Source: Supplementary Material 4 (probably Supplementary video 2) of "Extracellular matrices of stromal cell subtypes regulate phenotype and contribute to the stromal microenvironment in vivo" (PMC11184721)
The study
The authors use two hTERT-immortalised clonal stromal lines from the same donor, Y201 (multipotent) and Y202 (nullipotent), and test whether factors secreted by one line affect the shape and movement of the other.

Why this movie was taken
It is one of a pair of time-lapses of Y202 cells in colony-forming assays, one in medium conditioned by Y201 cells and one in medium conditioned by Y202 cells themselves. Which of the two media this file shows is not stated and is unsure. Imaging is label-free ptychography (quantitative phase imaging, Livecyte): there is no fluorescent marker, and brighter grey means greater phase signal, with the brightest points taken as nuclei. Single panel; images every 20–26 min (about 23 min here) for about 96 h; printed clock, apparently h:min:s, from 00:00:00 to 95:54:39. Scale bar 500 µm.

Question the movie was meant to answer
What shape do Y202 cells have in this conditioned medium, and how do they move and position themselves relative to one another over four days?

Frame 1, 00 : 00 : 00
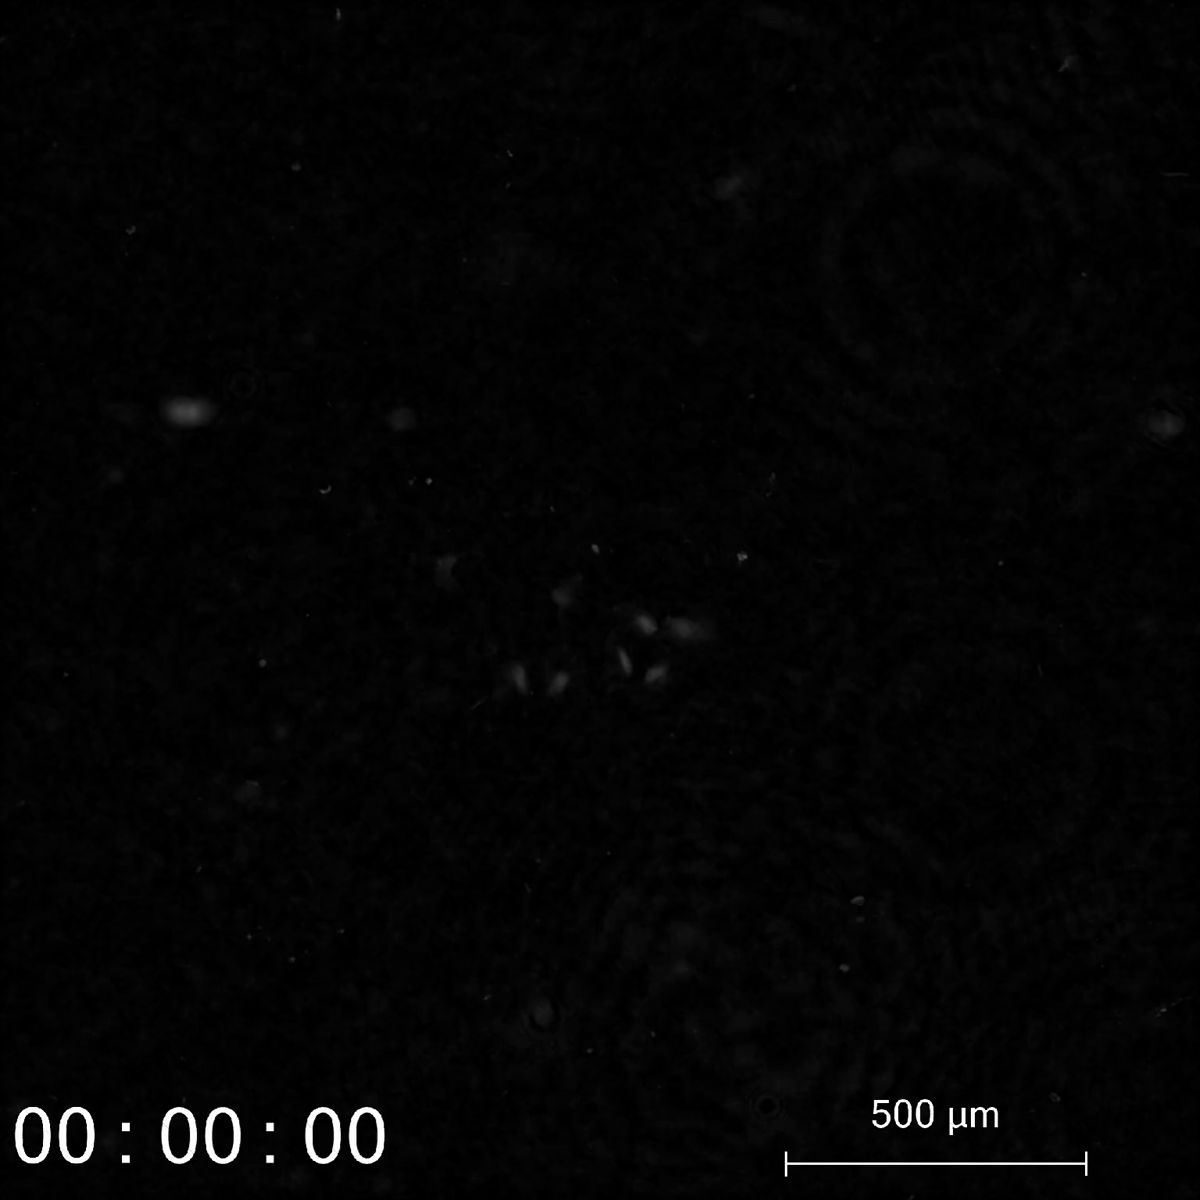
These are Y202 cells, human marrow stromal cells immortalised with hTERT, which keeps telomeres long enough for continued division without supplying any differentiation ability. Stromal cells of this kind adhere through integrins, spread by actin-driven protrusion and crawl by pulling on those adhesions. In a colony-forming assay they are plated sparsely, so a colony's layout depends on how often cells divide and whether daughters stay together or disperse. In earlier work Y202 cells were flattened and spread and formed compact, high-density colonies, whereas Y201 cells were elongated and formed dispersed colonies with little contact [PMC4471830]. The experiment asks whether secreted proteins, matrix or vesicles in conditioned medium alter that shape and movement; which medium is used here is unknown.

At the start, the cells occupy very little of a field about 2 mm wide. Seven form a loose group near the centre, many only 50–100 µm from a neighbour, and an eighth lies about 200 µm to one side. The group could be a young clone or cells that settled together; one frame cannot decide. Each has a phase-dense, nucleus-containing middle within a faint lamella, several with short processes, so they have already attached and begun to spread. A few spots lie hundreds of micrometres away and may be debris.

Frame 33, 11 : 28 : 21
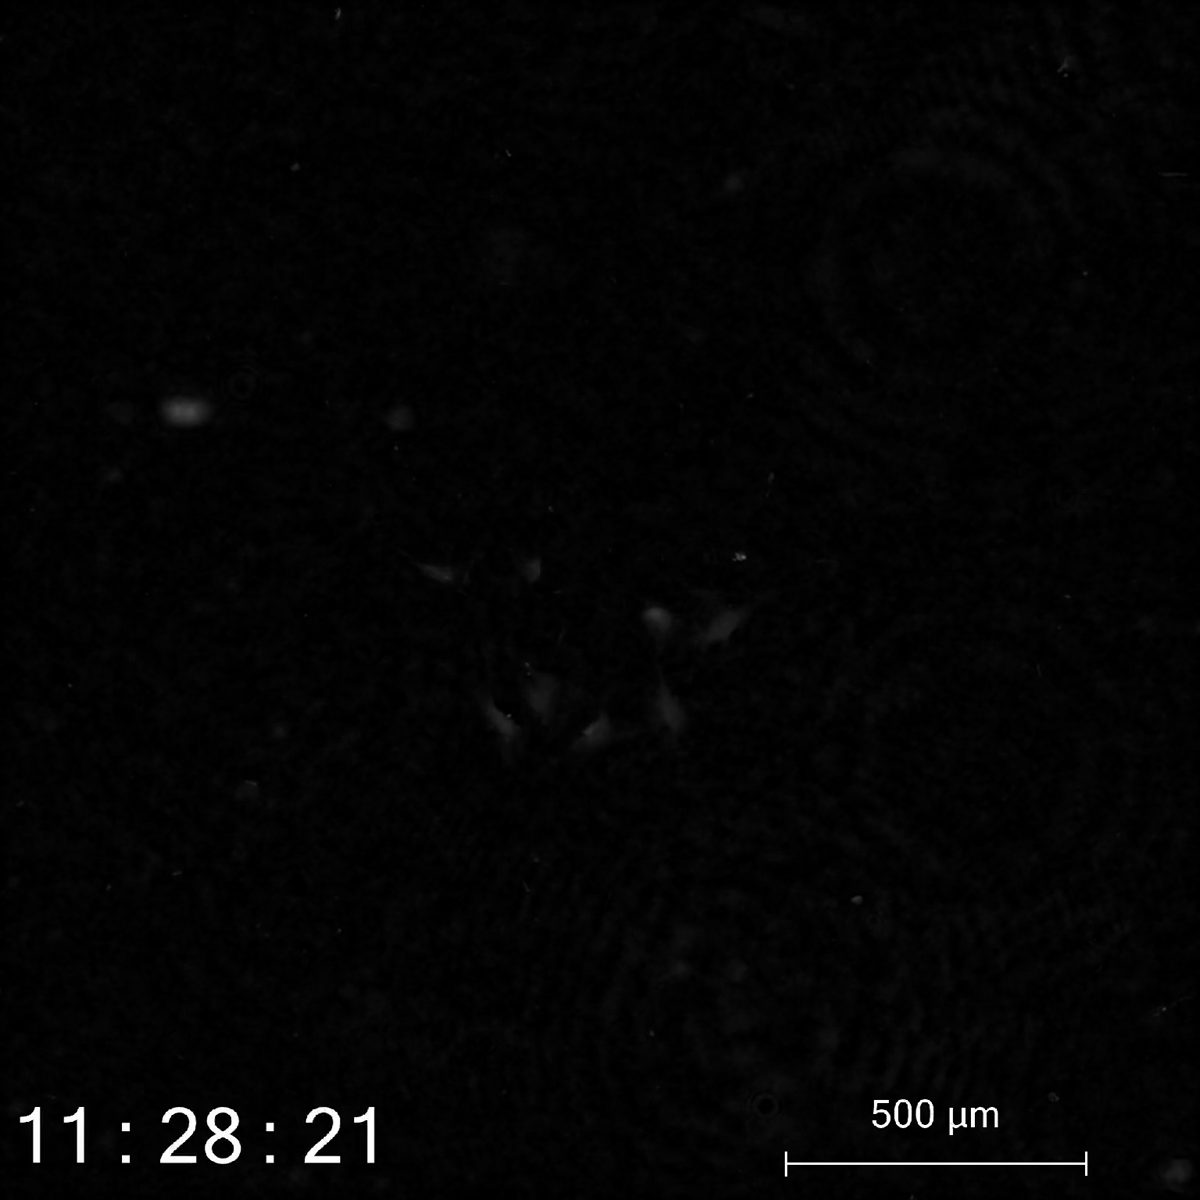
The Y202 cells flatten, polarise and crawl apart, opening the tight group into a loose ring without adding to its number. All eight can be followed throughout, and no completed division is visible. Within about three to five hours most change from small, dense bodies to broader, fainter shapes with tapered ends, as expected if actin-driven protrusion spreads their mass over new adhesions.

Net displacements run from about 20 to 135 µm, or up to roughly 12 µm/h, with the lower cells leaving an emptier centre. Contact inhibition of locomotion could drive this, as could random crawling from a crowded start.

One lower cell looks compact and dense at 09:38 but elongated again now, suggesting transient retraction; an upper cell is now compact, either retracting or entering mitosis. The brightest isolated object neither moves nor changes shape, so it is probably debris or a non-motile cell.

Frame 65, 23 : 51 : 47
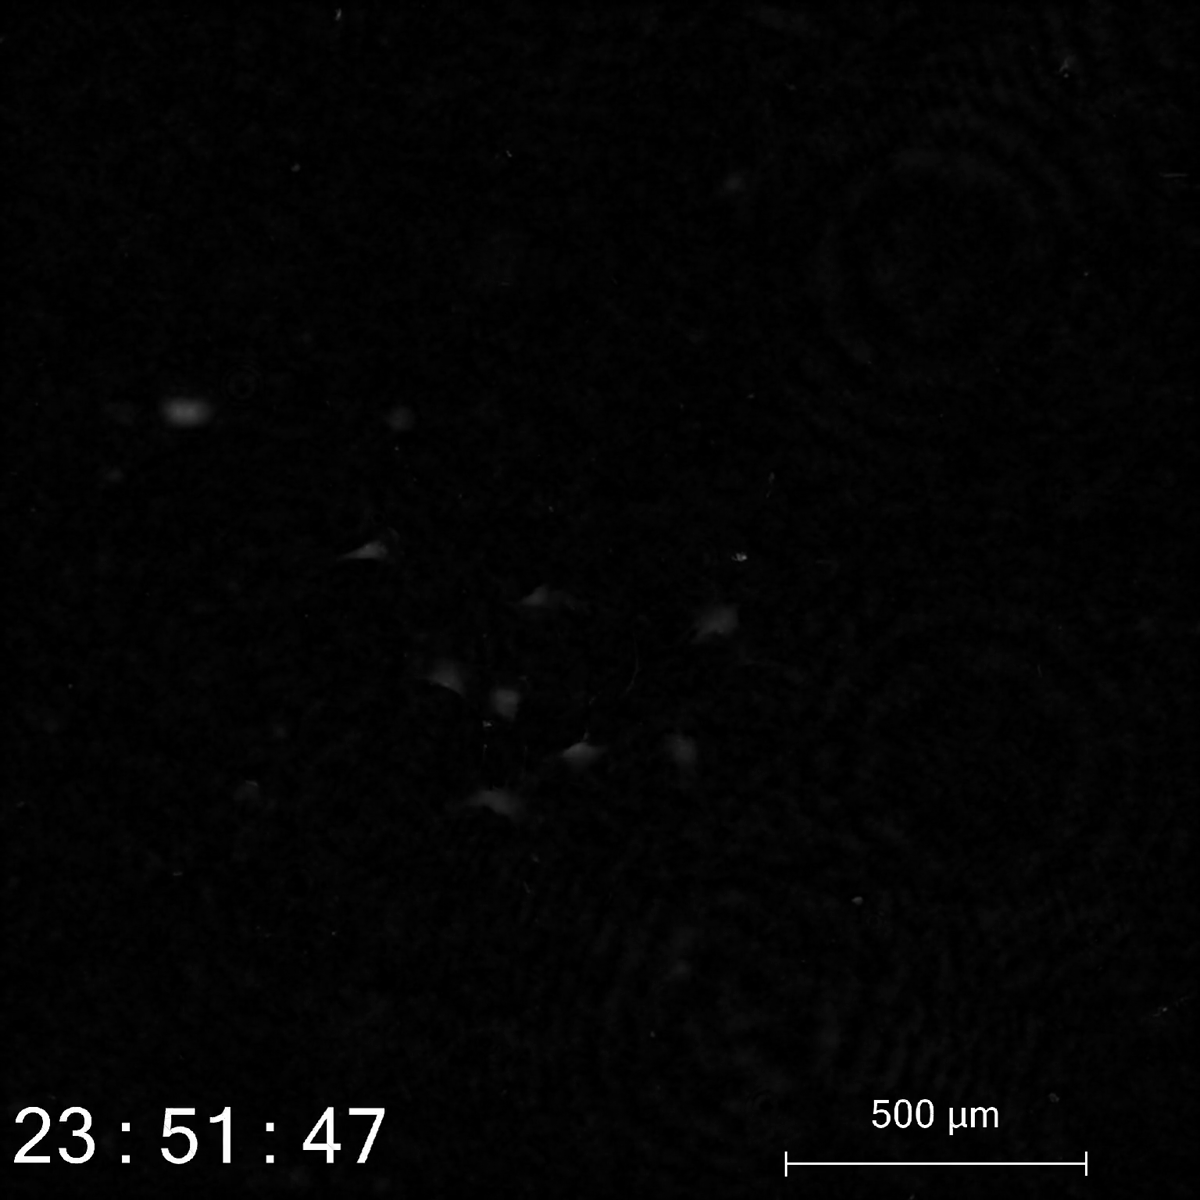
The eight Y202 cells keep crawling, but individually and by turning and doubling back rather than by spreading outward together. The compact upper cell elongates and slips about 250 µm down into the lower group, roughly 20 µm/h. Another lower cell stretches into a thin spindle, reverses, broadens and moves between two neighbours. A cell at the right edge shifts hardly at all. Inward moves like these weaken contact inhibition as the main explanation for the earlier opening and fit largely independent random crawling better.

The lowest cell shows the motility cycle: its body advances while a long tail stays stretched behind, then by 23:51 the tail is gone and the cell is broad again. Adhesions at the rear probably held until actomyosin contraction released them. Spindle and spread forms are therefore partly passing states of single cells.

The count is still eight, so the compact upper cell was retracting, not completing mitosis. Nearly a day without division suggests slow or delayed cycling.

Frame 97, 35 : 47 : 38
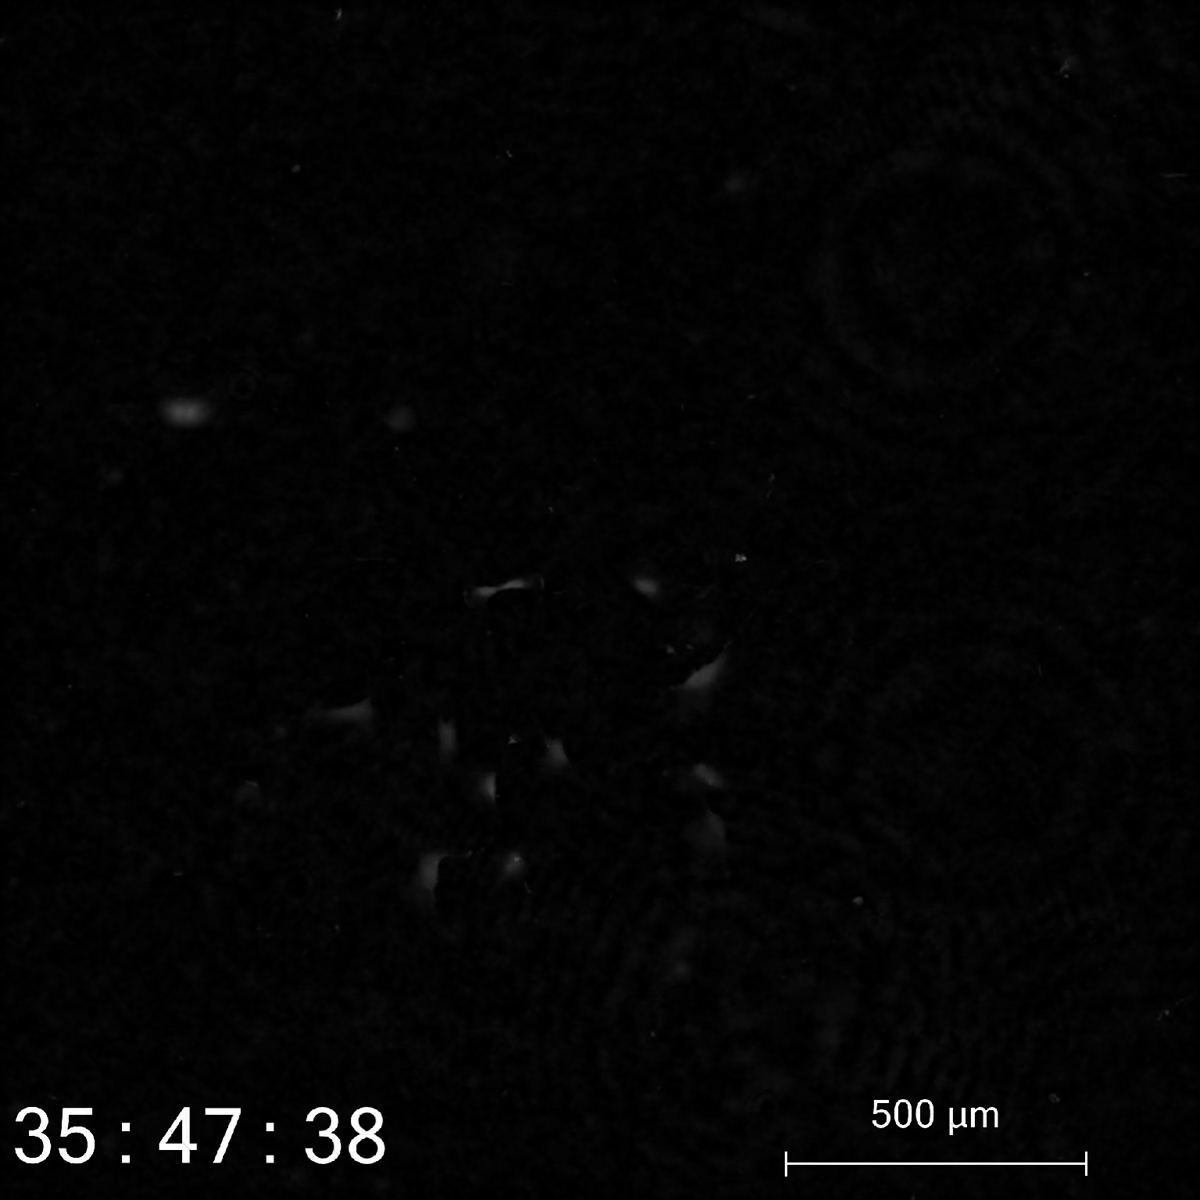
The Y202 cells have entered their first burst of division, about a day after the movie began. Six of the eight round up in turn between 25:42 and 34:53, becoming small and strongly phase-dense, as expected when adhesions are dismantled and cortical actomyosin contracts for mitosis. Four divide: the right-hand lower cell and two central cells each give two bodies by 29:50, and the upper-left spindle is a doublet by 35:20 and two daughters still joined end to end now. The count is therefore twelve.

Two others probably fail to divide. The lowest cell rounds by 29:50 and respreads with a dense spindle attached, but the spindle never leaves; it thins into a process of the same cell. The upper-right cell is a dense sphere at 33:57 and 34:25, then respreads as one broad body keeping about 85% of its rounded phase signal, roughly twice what one daughter should hold. Failed cytokinesis would explain both, leaving binucleate cells, though non-mitotic rounding is possible.

The clustering fits a plating lag followed by roughly synchronous cycling, so intrinsically slow cycling is less likely. Daughters respread within about two hours, one pair joined briefly by a fine strand, and crawl apart but stay nearby, so the colony grows loose rather than packed.

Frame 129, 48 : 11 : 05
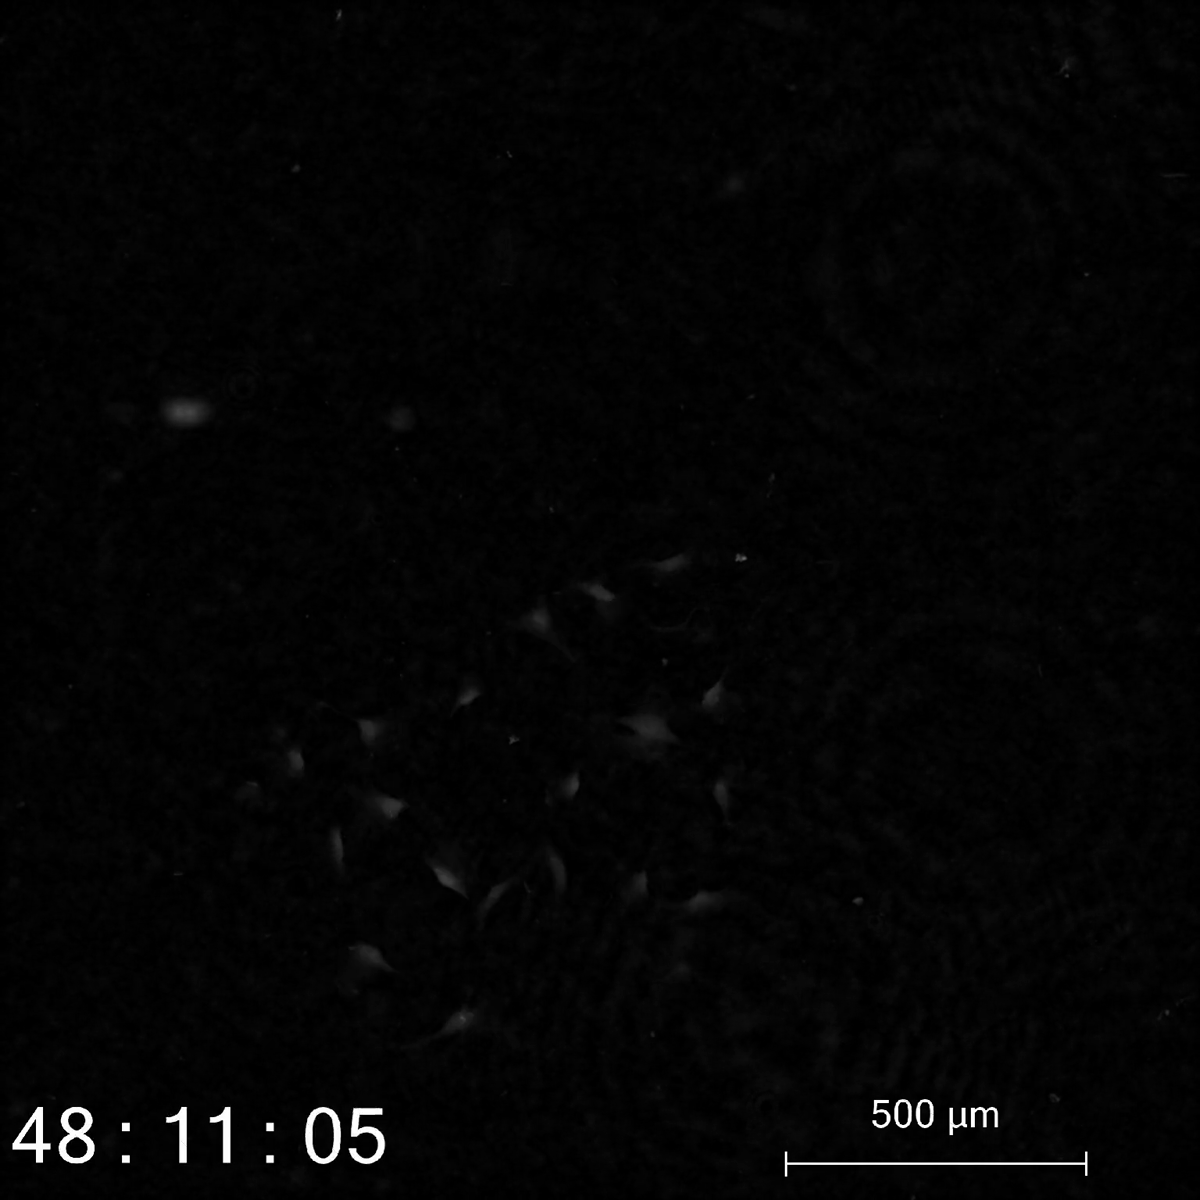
The Y202 cells go through a second wave of division, and the colony grows from twelve bodies to 19. The last upper founder divides first, at about 36:43, and the earlier upper pair drifts more than 200 µm apart. Two central cells give four small bodies between 39:55 and 42:13; they are sisters born at 28:27, so their cycles last only about 12 h. The right-hand pair born at 26:09 divides at 43:36 to 44:03, after about 18 h. Two broad left-hand cells are intensely phase-dense spheres at 44:03 and are both pairs by about 44:58. One is the lowest founder, dividing about 14 h after its probable failure; the other had not divided before.

Failure to differentiate therefore does not mean poor proliferation here. The founders' synchrony is already loosening, since first and third-generation divisions now coincide.

The cell now lowest crawls outward at about 30 µm/h until 44:03, then almost stalls. The upper-right founder that respread without dividing settles near the centre as the broadest cell. Daughters again disperse, keeping the colony open. Many are small and tapered, which may reflect recent division as much as the medium.

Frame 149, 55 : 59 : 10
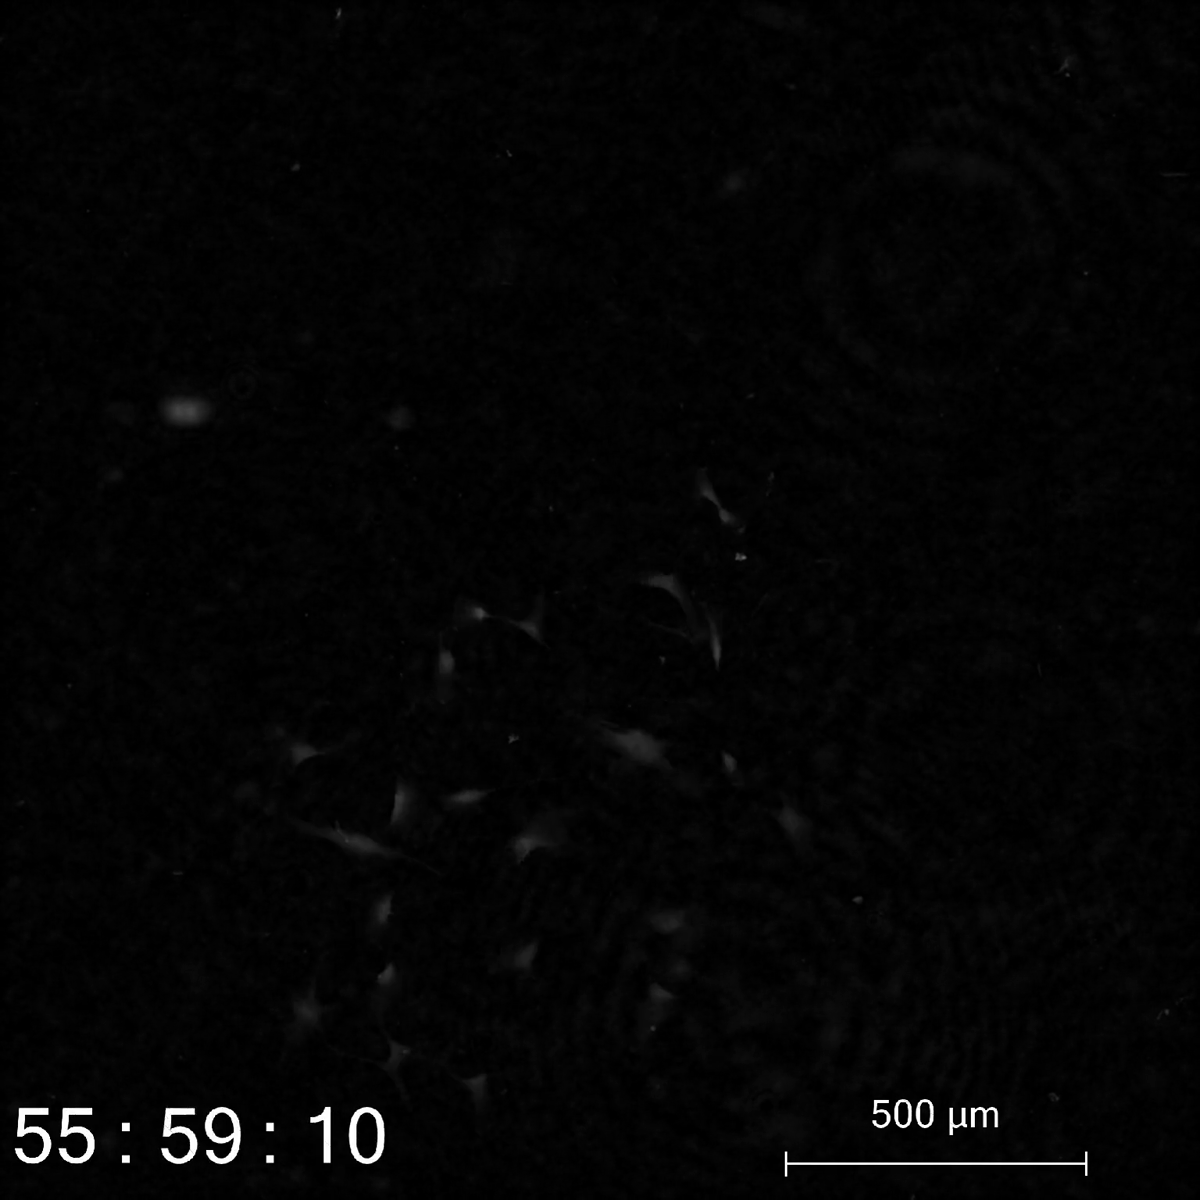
The Y202 colony keeps growing, from 19 to 23 bodies, but its divisions are now spread out in time, as expected if the early synchrony is fading. The lowest cell rounds up at 50:56, is two bodies end to end by 52:18, and its daughters finish about 145 µm apart. A right-hand cell rounds at 52:18 while keeping a long, thin process. It then gives two cells that end nearly 200 µm apart, one lying where that process ran, so the daughter perhaps followed the retained attachment. The uppermost cell is a doublet at 55:04 and two spindles within an hour. In the upper-left group one of two cells is dense at 54:09 and a tight doublet at 54:36, and its daughters are still joined by a strand.

Shape and motility differ between neighbours. The broad central cell, which is the founder that rounded near 34 h without dividing, stays spread and barely moves, while one on the left stretches to over 300 µm long. Individual crawling and separation of daughters still keep the colony open.

